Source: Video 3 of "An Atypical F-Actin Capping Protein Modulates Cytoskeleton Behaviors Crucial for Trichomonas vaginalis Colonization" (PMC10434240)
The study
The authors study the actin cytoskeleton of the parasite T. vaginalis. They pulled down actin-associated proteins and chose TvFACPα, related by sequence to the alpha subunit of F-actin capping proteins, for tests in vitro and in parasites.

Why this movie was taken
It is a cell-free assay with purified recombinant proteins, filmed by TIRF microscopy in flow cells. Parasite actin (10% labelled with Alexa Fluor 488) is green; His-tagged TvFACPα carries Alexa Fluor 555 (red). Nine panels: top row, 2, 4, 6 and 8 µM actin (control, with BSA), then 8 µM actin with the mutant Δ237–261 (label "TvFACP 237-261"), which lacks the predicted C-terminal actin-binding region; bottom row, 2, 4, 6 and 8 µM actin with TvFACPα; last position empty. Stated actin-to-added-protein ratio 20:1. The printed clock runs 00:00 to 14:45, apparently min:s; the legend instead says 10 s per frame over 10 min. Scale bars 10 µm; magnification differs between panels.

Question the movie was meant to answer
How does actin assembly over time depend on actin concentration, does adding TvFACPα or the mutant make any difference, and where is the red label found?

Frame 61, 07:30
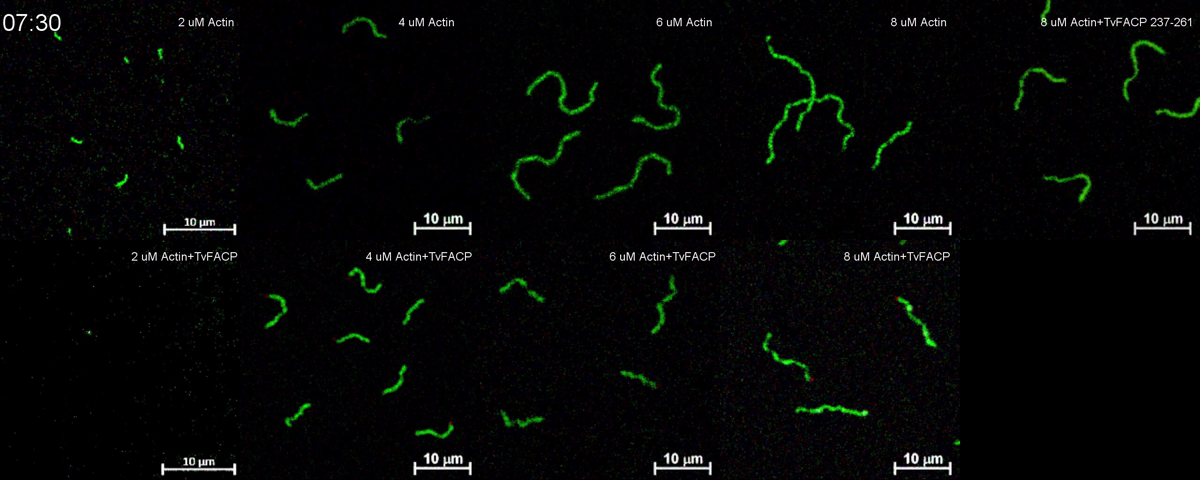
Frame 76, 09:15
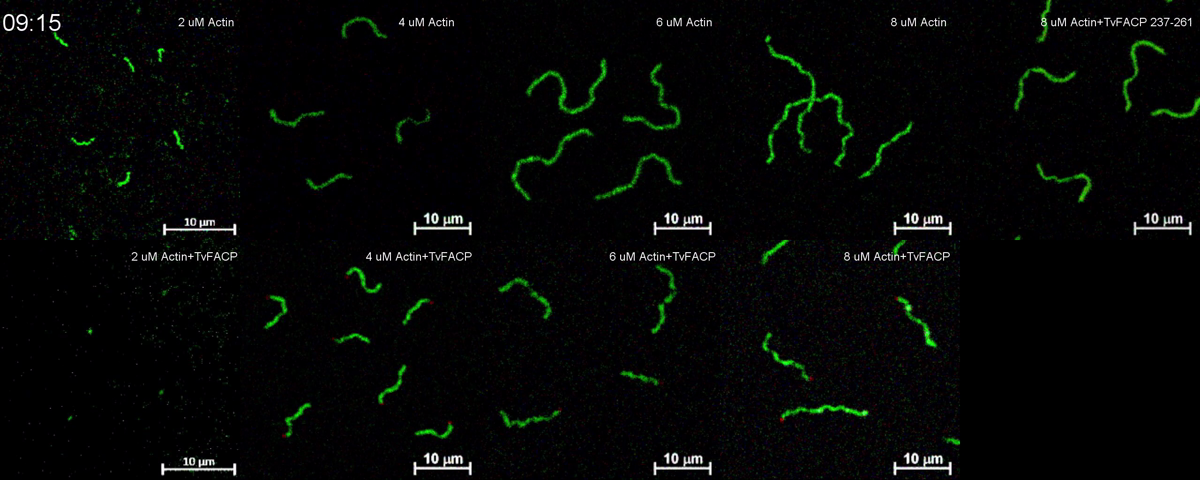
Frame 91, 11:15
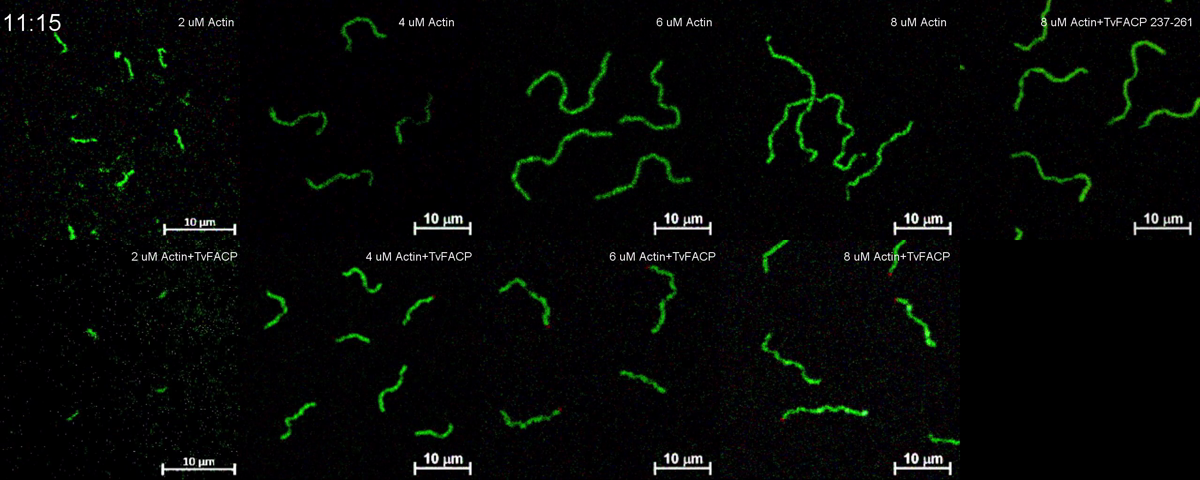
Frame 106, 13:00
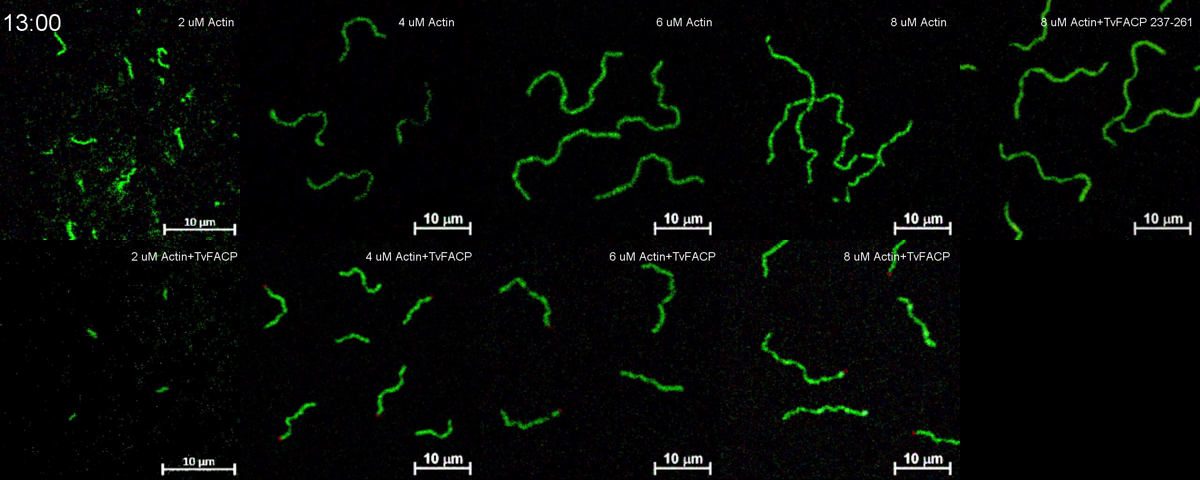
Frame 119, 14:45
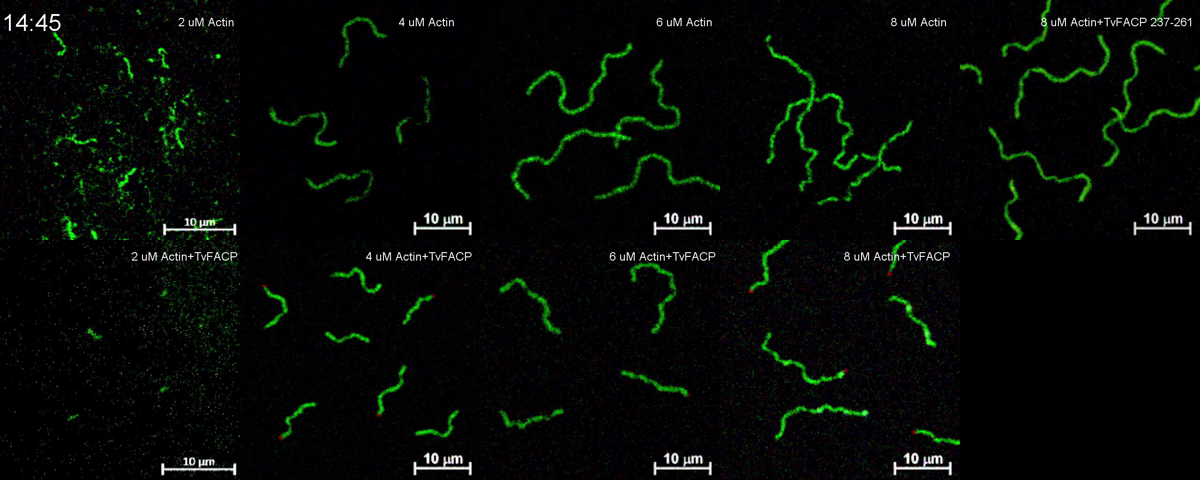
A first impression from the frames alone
A control filament pauses for about three minutes without any TvFACPα, then resumes. Seen: its growing tip moves only about 0.5 µm from about 08:45 to 12:00, then turns and extends by 12:30, waits near the tip of another filament, and has passed it by 14:45. The neighbouring filament lengthens by several µm over the same period. Inference: Trichomonas actin ends can pause by themselves, through surface snagging, an altered tip state or a trace capper in the preparation. The notes treat control growth as continuous, so some unlabelled stalls with TvFACPα may be this intrinsic pausing rather than unseen protein.

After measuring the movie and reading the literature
Some control actin filaments nearly stop, then resume
Without the capping-like protein, one of four Trichomonas actin filaments clearly almost stopped growing for about two minutes and then grew again, and the filament first reported probably did the same, a behaviour already known for actin held on glass by inactivated myosin.

Actin filaments in this assay grow from purified protein on glass coated with inactivated myosin, which holds them in the illuminated layer. The first reader saw one control filament stop for about three minutes and go on, with no TvFACPα present.

What stands against it comes first. The cause cannot be tested in this movie. A test for speeding-up after the slow spell is not significant for the reported filament (P=0.08) and clear for 1 of 4, its lower-right neighbour. With all four filaments in the reference curve, neither slow spell is significant (P=0.07 to 0.40).

Still, the slowing is there. From 08:45 to 12:00 the U filament's tip moves 0.62 µm, and its contour grows 0.55±0.14 µm/min, against 2.4 to 3.5 earlier. It has two flat stretches of about 1.5 minutes, with growth between. It then hooks and grows about 1.1 µm/min to 13:00; a rough tip estimate gives 1.6 to 14:45. The lower-right filament is the better case: 0.31 µm/min at 09:45-12:00, then 2.24, a change not matched in 300 simulations. Against a slowdown fitted to the other two filaments, both have unusually low three-minute slopes (P=0.0005), but not two-minute slopes (P=0.14 and 0.08). All four also slow after eight minutes.

Frozen frames last one step. Growth hidden outside the evanescent field should end in a jump of several µm, but the largest step is about 1 µm. Red label never passes threshold at the 4 control tips.

Fig 4D shows this field only at 07:30 and 15:00, and draws the lower-left kymograph with one straight line. The passages read do not mention control pauses. Fig S6, with raw kymographs, could not be displayed. Pausing is known: PMC4375888 reports occasional barbed-end pauses on every tether, a strong effect of NEM-myosin density, and continuous growth of free ends. The tether is thus the likeliest cause by inference. Only the species is new.

The reader's caution, that a stall without red is not proof of unseen TvFACPα, is fair. At 6 µM slow windows are rarer in control (0-14%, n=4) than with TvFACPα (41-65%, n=3), also after scaling to each filament's own rate (0-11% and 22-54%). With one field each, this describes the movie and does not show how much slowing is capping.

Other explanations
1. Smooth slowing alone (monomer depletion or ageing): real in 4 of 4 filaments. About 20% as the full account of the U filament, since its pause is not significant with all four in the reference and its speed-up is P=0.08. It does not explain the lower-right filament.
2. Growth hidden out of the evanescent field: about 10%. For: the U tip is at times dim (67-71 against 90-110) and other filaments thin or break up. Against: hidden growth at the earlier rate would give about 7-8 µm on relanding; the largest step is 0.93 µm (U) and 1.08 µm (lower-right).
3. Photodamaged subunit at the end: about 5%; a reversible stop fits poorly. PMC4375888 argues against light for pointed ends only.
4. Trace capper or an intrinsic state of Trichomonas actin ends: about 5%, untested.
5. Repeated frames: excluded; freezes in this panel are single 15-s steps at frames 39, 77 and 115.

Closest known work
PMC4375888 (opened; eLife 2015), nearest. Same: single-filament TIRF, NEM-myosin among the tethers, barbed ends with occasional pauses; it says earlier TIRF work (Kuhn and Pollard 2005; Fujiwara 2007) saw pauses and put them down to artefacts. Differs: it used 0.3-2 µM actin and varied tether density. Left as new: only that Trichomonas actin at 6 µM shows it.
PMC10902351 (opened; Toxoplasma actin on NEM-myosin). Same: parasite actin and tether. Differs: growth described as constant over 1200 s for five representative filaments; the passages read mention pauses only in pointed-end depolymerisation.
PMC5610305 and PMC10216264: search listings only, not opened.

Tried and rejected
A 4 µM control filament that seemed stalled (84% of windows) is a tracking error: a dim gap breaks its contour while its tip grows; even a lower threshold did not track it reliably, while the other two lengthen to about 18-19 µm. The 53-µm values for U and lower-left are a crossing, and late drops in other panels are broken contours. Comparing tip red in plateaus with growth failed: all points fell in one class. One short-window slope of -0.55 for U (10:45-12:00) depends on the window; 10:30-12:00 gives -0.08.
The earlier statement that intrinsic pausing cannot account for most of the TvFACPα slowing is withdrawn. Slow 2-min windows are 0-14% per control filament (n=4) and 41-65% per TvFACPα filament (n=3) at 6 µM; scaled to each filament's own mean rate, 0-11% and 22-54%. This difference is one field each, with some broken tracks.

